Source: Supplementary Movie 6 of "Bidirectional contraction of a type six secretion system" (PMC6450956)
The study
The authors film the T6SS, a phage tail-like apparatus made of an inner tube wrapped in a contractile sheath, in live EAEC cells, and test what individual proteins do in it. The sheath is built from a proximal end, held at a baseplate on the inner membrane; new subunits are added at the other, distal end.

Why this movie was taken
It shows the mutant TssA1[1-392], which lacks the C-terminal domain of TssA1, supplied on a plasmid to cells without their own tssA1. The sheath protein TssB1 is tagged with sfGFP, shown in grey: bright lines or spots are sheath, and the faint haze is cytoplasmic signal that gives the cell outline. Spinning disk confocal, cells on an agar pad. More than one example is shown; the field size differs between the first and last frames, so the clock may restart between clips. The clock appears to be min:s. Scale bar 2 µm. Blue arrowheads were added by the authors.

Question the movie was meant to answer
How do the sheath and its two ends behave over time when TssA1 is truncated?

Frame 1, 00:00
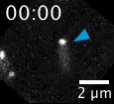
The type six secretion system is a contractile injection machine. A membrane complex and baseplate anchor the proximal end, and from there an inner tube and its TssB1/TssC1 sheath grow across the cytoplasm by adding subunits at the distal end. From other work, TssA1 sits at that growing tip and helps coordinate polymerization, and a completed sheath can be held at the opposite membrane. Contraction then drives the tube outward, and the ATPase ClpV takes the spent sheath apart for reuse. Here the cells have only TssA1[1-392], so the experiment asks whether sheath can still be built without the C-terminal domain, and whether each end stays attached.

In the marked cell, TssB1-sfGFP is concentrated in one compact focus, roughly 0.5 µm across, at one pole. The weak haze along the remaining cell, about 2 µm, is probably unassembled subunits, so a soluble pool appears to remain. No extended sheath crosses this cell yet. The focus could be a sheath just starting at a baseplate, a contracted remnant, or an aggregate of TssB1; one frame cannot separate these. The neighbouring signal also shows foci rather than a long sheath, though the field edge cuts it off. Elongation from the focus would favour a nascent sheath.

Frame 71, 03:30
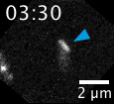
The marked cell is now building a sheath from its polar site, so TssA1[1-392] still permits polymerization. The polar focus first dims by 01:09 while the cytoplasmic haze becomes somewhat clearer, then TssB1-sfGFP extends obliquely into a line about 1 µm long by 03:30. One end stays near the pole, probably the baseplate-held proximal end; the other advances toward the opposite side wall, as expected if subunits join the distal end. The haze weakens again during growth, consistent with drawing on the soluble pool, although bleaching could contribute.

The early dimming refines the first note: the initial focus was probably, at least in part, a contracted remnant being dismantled before a new sheath began nearby. Growth is slow, roughly 0.2 µm per minute, but without a control its cause is open. No contraction or detachment is evident, and reaching the wall would not prove distal anchoring. The neighbouring cell loses some foci and gains another, suggesting sheath turnover there too.

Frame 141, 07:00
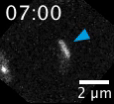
The same sheath is still elongating in the marked cell, but more slowly: it goes from roughly 0.95 to 1.2 µm in 3.5 minutes, about 0.09 µm per minute, with no contraction. The polar end stays put, supporting a baseplate-held proximal end. The opposite end follows the side wall toward midcell, swinging the sheath closer to the cell's long axis. Probably the growing tip met the envelope and slid as subunits were added, so contact neither stopped growth nor fixed the tip firmly. *V. cholerae* sheaths lacking TagA, a membrane protein that blocks further polymerization, likewise tilt and slide toward the pole after reaching the far membrane (PMC6745524).

Two canonical EAEC sheaths in the study's Supplementary Movie 2 cross the cell at about 0.4 µm per minute, then nearly stop and hold their angle. Growth here is slower, but the clearer difference is that it continues along the wall. The cell's total TssB1 signal stays nearly constant while the haze fades, so subunits are moving from the pool into the sheath rather than bleaching away. A shrinking pool or inefficient tip assembly by truncated TssA1 could each slow growth. In the neighbour, one focus fades while the bright one persists, perhaps a stable aggregate or an undismantled sheath.

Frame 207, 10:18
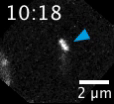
The sheath in the marked cell has fired, contracting toward its polar end. Until then it kept growing slowly, from about 1.2 µm at 07:00 to nearly 1.4 µm at 10:12, roughly 0.06 µm per minute, with its far end still creeping along the side wall. By 10:15, within one 3-second step, TssB1-sfGFP packed into a thicker, brighter rod about 0.85 µm long, some 60% of the extended length. Shortening with brightening fits the same subunits being compacted; disassembly should instead have dimmed the sheath. A contracting sheath would normally expel its inner tube, but the tube is unlabelled and delivery is not shown.

The polar end barely moved while the opposite end was pulled back toward it. This strengthens the baseplate reading, and shows that the distal end did not withstand contraction. That alone is not a sign of the mutation: canonical sheaths in the study's EAEC control (Supplementary Movie 2) also pull away from the far wall when they fire. The sliding before firing is the more telling sign of weak distal anchoring. No ClpV-driven dismantling is evident yet.

The neighbour's bright focus disappears by 09:12, which weakens the stable-aggregate idea, although it may have moved out of view.

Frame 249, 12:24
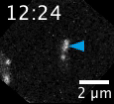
The contracted sheath is now loose in the marked cell and is probably being dismantled. Its TssB1 rod swings repeatedly, oblique at 10:18, near the cell's long axis by about 10:50, oblique again around 11:42, then tilted slightly the other way by 12:24. Both ends shift by up to about 0.4 µm, so the polar end no longer looks firmly held. The baseplate grip inferred earlier may therefore have held through firing but been lost afterwards. A contracted rod also pivots in one canonical EAEC control sheath, so such swinging need not come from truncated TssA1.

The rod loses roughly a third of its signal and becomes patchier, shortening only slightly. The haze, which had faded throughout growth, stops falling and recovers a little, which fits ClpV returning some subunits to the pool. Meanwhile, TssB1 gathers into a focus near midcell. A faint spot is already there just after firing, level with the former distal tip; it grows clear from about 10:45 and keeps brightening to 12:24. It may be a nascent sheath reusing subunits, but it has not elongated. It could also be a piece left near the distal end, since EAEC sheaths sometimes split when they contract. The neighbour's two foci also brighten, so uniform bleaching cannot explain the rod's dimming.

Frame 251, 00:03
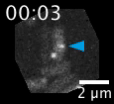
The movie now follows a different cell with the same TssA1[1-392] background, so nothing here continues from 12:24. The first cell's clip ended before dismantling was complete or its midcell focus elongated, leaving both readings open.

This new cell, about 2 µm long, holds two compact TssB1 foci roughly 0.8 µm apart. The marked one lies against a side wall, and the brighter one is at the opposite edge nearer one pole. The cytoplasmic haze is clear along the cell, which suggests plenty of unassembled TssB1 for polymerization, although contrast may differ between clips.

Over these 3 seconds the brighter focus stays in place. The marked focus dims slightly and spreads toward the opposite wall, which could be the start of a sheath growing from an envelope-held baseplate. However, the change is too small and brief to separate from flicker or focus drift. Sustained extension with the wall end fixed would support a nascent sheath; fading without extension would favour a contracted remnant being recycled.

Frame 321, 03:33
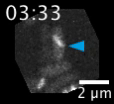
The second cell is building a sheath, which settles the last note's question: the marked TssB1 focus was a nascent sheath, not a remnant being recycled. Its end at the arrowhead wall stays put, as a baseplate-held proximal end should, while the sheath grows from about 0.5 to 0.9–0.95 µm. It spans the cell's width by about 01:00. The far end then shifts along the opposite wall toward the pole farther from the lost focus, and the sheath tilts by nearly 30°. Probably the distal tip met the envelope and slid as subunits were added, much as in the first cell. Growth is slow, about 0.13 µm per minute overall, and it slows only mildly after wall contact, so reaching the envelope again fails to stop it. The sheath has not contracted.

The other, brighter focus fades steadily and is gone by about 00:27. ClpV may have dismantled a contracted sheath there, releasing subunits for reuse, but movement out of focus is possible. A nearby cell also extends a sheath to about 0.8 µm, so polymerization with TssA1[1-392] is not unique to the marked cells.

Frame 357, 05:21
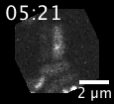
The second cell runs its sheath through firing and recycling. Between 03:33 and 03:36, within one 3-second step, the TssB1 line, about 0.9 µm long, packs into a thicker, much brighter rod of about 0.6 µm. It is drawn toward the arrowhead wall, so the baseplate-held end kept its grip while the distal end let go, as in the first cell. The rod keeps its length for about 40 seconds while its free end swings, then shrinks to a dot on that wall by about 04:24 and is gone by 05:00.

As the dot dims the cytoplasmic haze brightens and evens out, while the cell's total TssB1 signal falls only slightly. Bleaching or loss of focus would not do this: ClpV is probably returning TssB1 to the soluble pool. The last remnant sits at the wall, so this rod apparently pivoted about a held end, whereas both ends of the first cell's rod moved; post-firing release is therefore not a consistent outcome.

From about 05:09 a new TssB1 focus brightens steadily, roughly 0.5 µm from the old wall site and toward the opposite side of the cell. It is probably a new assembly drawing on the recovered pool, though it has not elongated. The nearby cell's sheath lengthens slightly and has not contracted.

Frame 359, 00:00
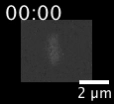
A third cell now comes into view, in the same TssA1[1-392] background, and it is apparently between assembly cycles. TssB1 is spread as a weak, fairly even haze along its roughly 2 µm length, with no focus or line, so most of the sheath protein in the focal plane is probably unassembled. Unlike the first two cells, which opened with foci, this one offers a chance to see a sheath start from nothing. A baseplate could already be waiting, since only the sheath is labelled, and a small or out-of-focus assembly could be missed. The haze is faint here, but contrast may differ between clips, so it says little about pool size.

The second cell's clip ended at 05:24 with its new TssB1 focus still in place and slightly more compact, but not elongated. Persistence makes flicker less likely, yet whether it was a nascent sheath stays open. Its neighbour's sheath remained extended, without contracting.

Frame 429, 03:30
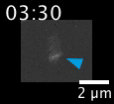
The third cell starts a sheath from an evenly spread TssB1 pool, so here initiation itself is visible. A small TssB1 focus stands out by about 00:27 at one side wall near a pole, probably on a baseplate, and by 01:09 it has become a line of 0.5–0.6 µm crossing most of the cell's width. With no earlier focus visible, recycling of an old sheath is an unlikely source.

The sheath grows on to almost 0.8 µm by about 02:10, at roughly 0.25 µm per minute, then gains very little by 03:30. Its starting end stays near its wall. The far end reaches the opposite wall by about 01:50 and then shifts some 0.2 µm along it toward midcell, tilting the sheath further even while its length barely changes. As in the first two cells, the growing tip probably slides along the envelope, so wall contact slows growth here without fixing that end.

The haze weakens mainly while the line is growing, and the summed signal of line and haze stays about constant, so subunits are being drawn from the pool and bleaching adds little. The sheath has not shortened, so contraction is not evident.

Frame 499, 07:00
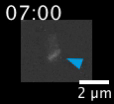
The third cell's sheath stays extended and uncontracted through another 3.5 minutes, still lengthening but very slowly. TssB1 goes from about 0.8 to 0.9 µm, roughly 0.03 µm per minute and near the measurement limit. The starting end stays by its side wall, as expected for a baseplate-held end. The far end moves about 0.2 µm along the opposite wall toward midcell, gradually and right up to 07:00, so the sheath's tilt rises from about 28° to 40°.

A line confined between two walls must tilt as it lengthens, so slight growth could account for this swing. An unanchored tip pivoting freely is also possible, but the one-way drift suggests that the wall limits its movement. Either way, the distal end is not firmly fixed. Two canonical EAEC sheaths in the study's Supplementary Movie 2 held their angle to within a few degrees for minutes after reaching the far wall.

The haze remains faint but present, so subunits may not be fully exhausted; inefficient tip addition with TssA1[1-392] could contribute to the slow growth. As in the first cell, wall contact does not promptly trigger firing, but the control sheaths also wait for minutes, so this delay is not itself a defect.

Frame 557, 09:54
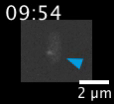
The third cell fires its sheath and then recycles part of it. Between 07:03 and 07:06, within one 3-second step, the TssB1 line packs from about 0.9 µm into a thicker, brighter rod of about 0.6 µm. Its starting end remains at its side wall while the far end pulls away from the opposite wall. All three marked sheaths thus contract toward the end where they began. EAEC sheaths can also contract toward the distal end, which requires TagA (PMC6745524), so one-way contraction fits a distal end that is not held, but three events are few.

The rod then swings through a wide angle by 07:57, and it shrinks to a dot by the starting wall by about 08:35. As the dot dims, the haze becomes clearer and more even, and returns to the nearby pole, as expected if ClpV releases TssB1 into the soluble pool. The haze does not fully regain its starting level, so some bleaching or loss from focus is likely by now.

The dot shifts roughly 0.3 µm along the wall toward midcell by 09:54. The remnant is therefore probably loosely held or detached, though a new focus replacing it cannot be excluded. Post-firing grip again varies.

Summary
The T6SS grows a TssB1/TssC1 sheath around an inner tube from a baseplate, then contracts to expel the tube. ClpV recycles the spent sheath. With TssA1[1-392], three cells still assembled and fired sheaths.

The first cell's polar focus dimmed early, probably a remnant being dismantled. A new sheath grew to about 0.95 µm by 03:30, 1.2 µm by 07:00 and nearly 1.4 µm by 10:12, contracted to about 0.85 µm by 10:15, then swung loosely and dimmed through 12:24 while a new focus brightened near midcell.

The second extended from a wall focus to about 0.9 µm by 03:33, packed to about 0.6 µm by 03:36 and vanished by 05:00 as cytoplasmic TssB1 recovered. A new focus brightened from about 05:09.

The third began with only a diffuse pool. It started a sheath by about 00:27, reached almost 0.8 µm by 02:10 and 0.9 µm by 07:00, fired by 07:06 and shrank to a dot by about 08:35; a faint focus remained at 09:54.

In each cell the tip reached the envelope and slid along it, tilting the sheath by some 20–30° as it slowly lengthened. Tube expulsion and ClpV were not imaged.

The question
Largely answered for the ends. Truncated TssA1 permits initiation, elongation, contraction and probably disassembly. One end stays near its starting site during growth and firing, consistent with baseplate anchoring. The other slides along the envelope, then retracts at contraction, so it is not lastingly fixed. The sliding is clearest at 03:30–10:12 in the first cell, 01:00–03:24 in the second and 02:10–07:00 in the third; firing at 10:12–10:15, 03:33–03:36 and 07:03–07:06. Two canonical EAEC sheaths in Supplementary Movie 2 behave differently before firing: they cross the cell, nearly stop and hold their angle for minutes. So the sliding is the likely effect of the missing C-terminal domain. Retraction of the far end at firing, the wait before firing and pivoting of a contracted rod also occur in those controls and are not mutant signs. The limits are few cells, no full-length TssA1 plasmid control here, and end identities inferred from TssB1 alone.

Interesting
First, wall contact does not end growth: the tip slides and the sheath tilts. *V. cholerae* without TagA, which blocks polymerization once the sheath spans the cell, shows the same tilting and sliding (PMC6745524). In *E. coli*, TagA binds TssA and stabilizes the distal end, so the C-terminal domain may be needed for that capture. I am fairly sure of the sliding, less of the cause. Image TagA with truncated and full-length TssA1, and compare with a *tagA* deletion.

Second, TssB1 moves between pool and sheath. In the first and third cells the haze falls while total signal stays nearly constant during growth; in the second the haze hardly falls but clearly recovers as the contracted sheath shrinks. Pool size may limit sheath length, most plausibly in the first cell, where the haze drops to about a third. I am moderately sure. Measure whole-cell fluorescence in z-stacks, vary TssB1/TssC1 levels together, and deplete ClpV.

Third, spent sheaths differ in their grip on the envelope: in the first cell both ends move, in the second the rod pivots and shrinks at its wall, in the third the dot drifts. Contraction may sometimes break the baseplate connection, which could decide whether a site is reused. I have low confidence, with three cells and pivoting also seen in one control. Image TssB1 with a membrane-complex marker through repeated firings in many cells.

